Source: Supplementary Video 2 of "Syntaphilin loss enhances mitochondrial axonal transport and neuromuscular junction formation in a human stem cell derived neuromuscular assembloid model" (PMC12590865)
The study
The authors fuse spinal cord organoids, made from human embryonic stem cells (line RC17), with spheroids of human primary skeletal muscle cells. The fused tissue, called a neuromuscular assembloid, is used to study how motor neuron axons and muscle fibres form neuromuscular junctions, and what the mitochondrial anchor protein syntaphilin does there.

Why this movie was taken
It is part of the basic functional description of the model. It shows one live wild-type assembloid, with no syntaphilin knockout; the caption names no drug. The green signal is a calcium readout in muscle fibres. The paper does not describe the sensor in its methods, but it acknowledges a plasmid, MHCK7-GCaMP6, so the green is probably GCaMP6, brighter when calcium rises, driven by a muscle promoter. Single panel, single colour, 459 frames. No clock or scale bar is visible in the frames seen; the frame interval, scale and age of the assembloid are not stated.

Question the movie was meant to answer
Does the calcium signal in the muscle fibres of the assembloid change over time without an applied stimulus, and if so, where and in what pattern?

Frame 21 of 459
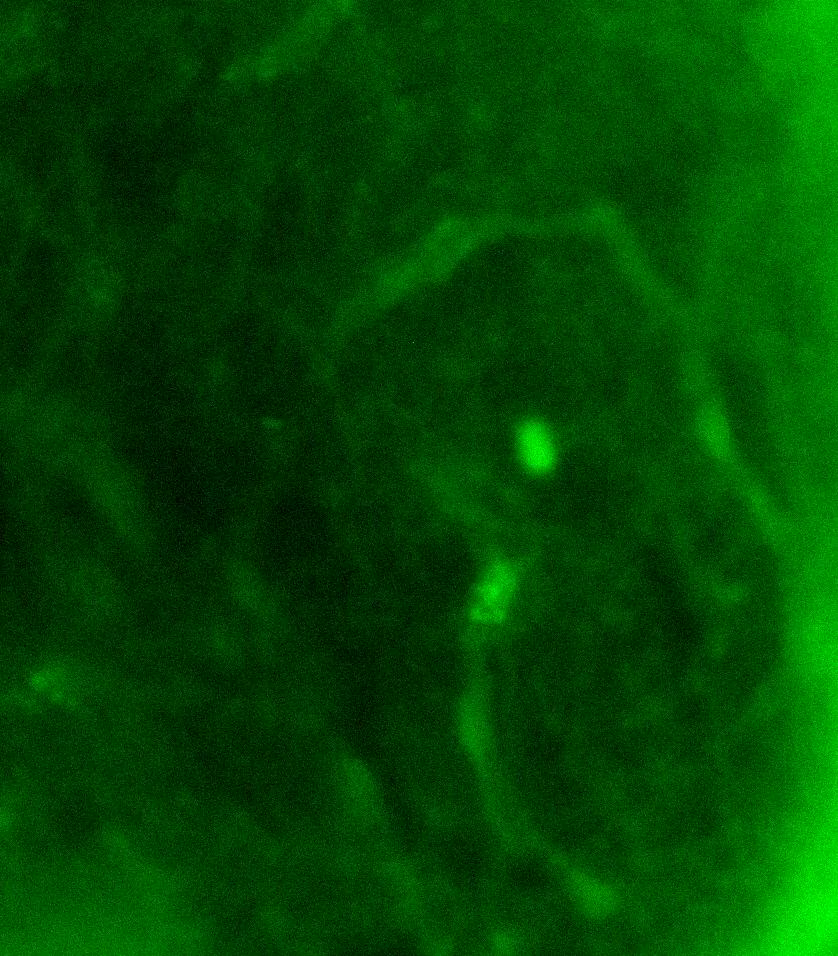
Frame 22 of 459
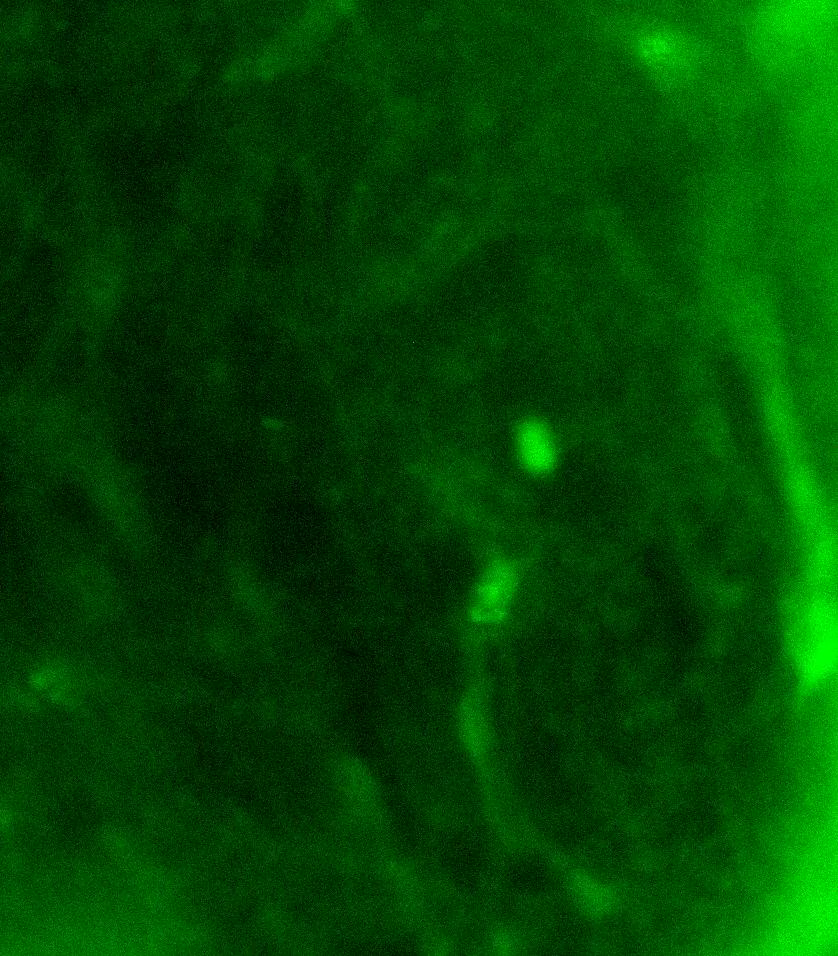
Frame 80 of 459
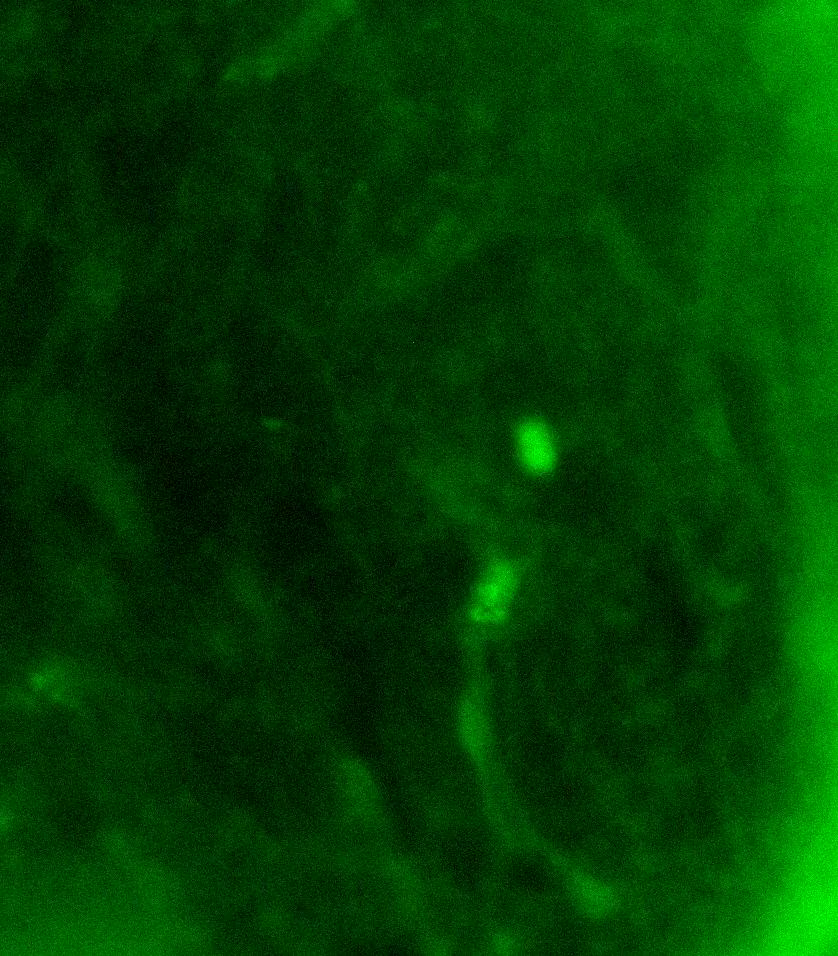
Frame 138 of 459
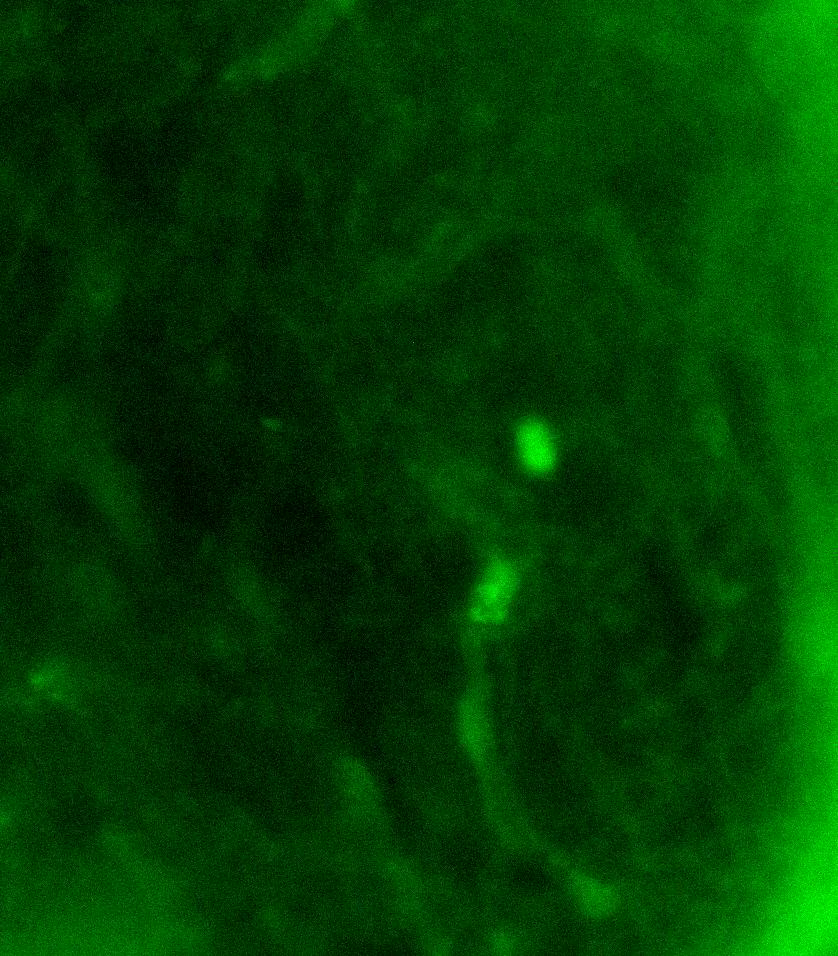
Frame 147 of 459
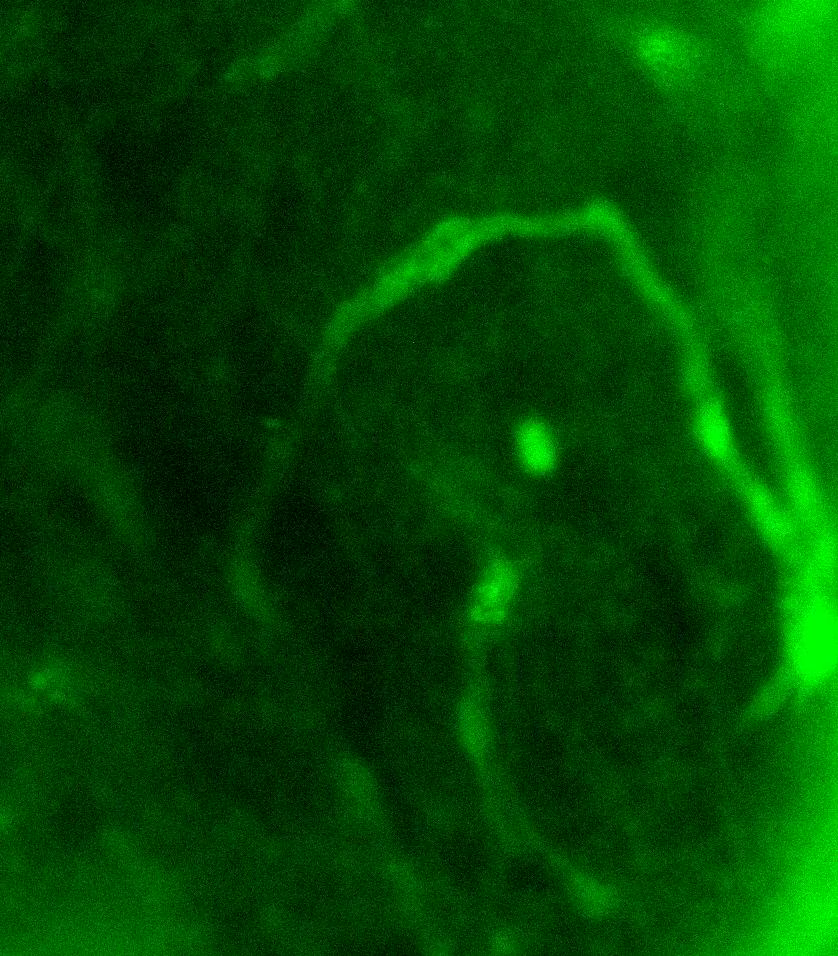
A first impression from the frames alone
Two unsynchronised muscle units both speed up during an unstimulated recording, without losing release strength. Seen: the arch goes from 15 releases in frames 1-100 to 44 in frames 301-400, and the marginal unit from 9 to 21, yet their peaks coincide no more often than chance. Late arch releases (377, 393, 457) are still strong, so the store shows no sign of running down. Inference: a slow factor common to both fibres may set their rates while a separate trigger sets each event. Candidates are rising spinal network drive, slow depolarisation, potassium build-up, warming, or an effect of the excitation light on muscle or motor neurons. If the light is the cause, part of the 'spontaneous' rate would come from the recording itself, which matters when comparing genotypes.

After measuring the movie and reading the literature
Two muscle fibres fire faster in one recording
In one of three unstimulated calcium films of a lab-grown nerve-muscle tissue, two of three measured muscle units flash about two and a half to three times more often late in the film than at the start, out of step with each other, while in the other two films the rate falls instead, so the cause is unknown.

What cannot be tested comes first. The cause needs films with varied light, dark intervals, curare, or muscle alone, and the paper has no such calcium films. The one available test, repetition, went against a general effect: 0 of 2 other calcium films accelerate.

A muscle fibre driven by nerve, or by its own membrane, releases calcium in brief pulses. In this film of one neuromuscular assembloid I measured three active units. Two of the three quicken. In successive blocks of 100 frames the arched fibre fires 15, 29, 39 and 45 times and the marginal unit 9, 8, 17 and 23 times, and the trend holds across thresholds. Weak early events were not missed, since every synthetic event inserted there was recovered. Drift and repeated frames do not explain it. The two units coincide no more often than chance.

The claim needs trimming. The arch is undersampled late on, so its late rate is a lower bound. 'Without losing release strength' fits the arch, but the typical marginal event shrinks. A common factor is not shown: the marginal unit is flat for 200 frames while the arch about doubles, yet shared and separate time courses are not distinguishable (p=0.065). The third unit, with seven events, shows no speed-up.

Camera timing is not documented. Calcium decay, used as a clock, is steady in the lower fibre on three clean events with one outlier. In the marginal unit it drifts faster (p=0.09), which would permit some warming or a modest stretch in frame interval, though not one large enough to explain the rise.

In Video 3 the rate falls weakly (11, 7, 6, 5 per quarter) and in Video 4 clearly (36, 30, 19, 18). Acceleration is therefore not a regular feature of these three films. They may differ in light dose and frame rate, so a light effect in Video 2 remains possible.

My best reading, at about 0.5, is a slow drift of excitability or motor drive in this recording. This would be ordinary: depolarisation raises the frequency of subthreshold potentials in rat myotubes, and light heating raises firing in a neuron model. These causes cannot be separated here.

The source paper mentions spontaneous calcium waves; I found no rates or calcium-imaging methods, and the figures opened show no calcium data. The nearest opened work, PMC10730704, reports curare-sensitive spontaneous muscle calcium. What is left as new is one film's drift. The practical caution, an inference, is that a short window may misstate a fibre's rate.

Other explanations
1. Excitation light, by heat or photochemistry (about 0.25). For: exposure accumulates during the film; light heating raises firing in a neuron model. Against: Videos 3 and 4, also fluorescence films, show falling rates. Light dose and microscope are not stated, so these are not matched controls. Seen: no light manipulation at all.

2. Warming of the dish (about 0.10, overlapping with 1). For: would raise both rates; the marginal decay residual falls 0.095 to 0.033 (rho -0.30, p=0.09), the direction expected of warming. Against: the lower fibre's clean residuals are unchanged (three events, one outlier), and the arch residual drifts the other way on few events.

3. Lengthening frame interval or splicing (about 0.04). For: would raise every per-frame rate; the marginal residual would allow a stretch of about 1.5-fold (calculation). Against: too small for the 2.5 to 3-fold rise; lower-fibre decay steady; third fibre not faster.

4. Missed early events (below 0.02). Against: all inserted early events recovered, trend at all thresholds.

5. Chance drift of two bursty fibres (about 0.1). For: one film only, and rates fall in the other two. Against: far from a stationary rate (p about 1e-21, but under an independent-frame model that bursting would break).

6. Potassium build-up: part of the broad class; nothing here measures it.

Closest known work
Nearest opened: PMC10730704 (passages read): human self-organising nerve-muscle culture with spontaneous muscle calcium transients, abolished by curare while neurons keep firing. Same: spontaneous, nerve-driven muscle calcium. Left as new: only the within-recording acceleration of two unsynchronised units, from one film.

PMC12590865 (source, passages read): same movie, activity mentioned but not quantified.

PMC6516829 (passages read): human 3D nerve-muscle co-culture with MHCK7-GCaMP6; mentions spontaneously active fibres. No rate drift in the passages read.

PMC5095645 (passages read): rat myotubes without neurons; depolarising current raises, hyperpolarising current lowers, the frequency of subthreshold potentials. Possible mechanism; differs in injected current and in often synchronous activity.

PMC7010719 (passages read): model in which light heating raises spontaneous neuronal firing, and cites light raising cortical firing. Supports the light rival; brain tissue and fibre light.

PMC12232128 (passages read): assembloid muscle calcium spikes after glutamate; no rate drift in the passages read.

Not opened, seen only in search results: PMC8346474, PMC13337066, PMC12667899.

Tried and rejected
Missed early events: rejected by inserted events and threshold sweep. Lengthening frame interval: not supported as the main cause, but a modest stretch is not excluded. Drift, defocus, duplicate frames: no evidence. Light leaking between ROIs: no zero-lag correlation. Rising resting calcium: appears only after background subtraction, raw troughs rise no more than the static spot, so not claimed. Same-frame coincidence deficit (about 4% one-sided): not claimed. Late-arch amplitude against preceding interval: none, p=0.16. Motion energy in contraction videos: Video 1 has displaced blocks around frames 115-133 and 301-320 and Video 5 a drug-addition disturbance, so no rates were drawn.

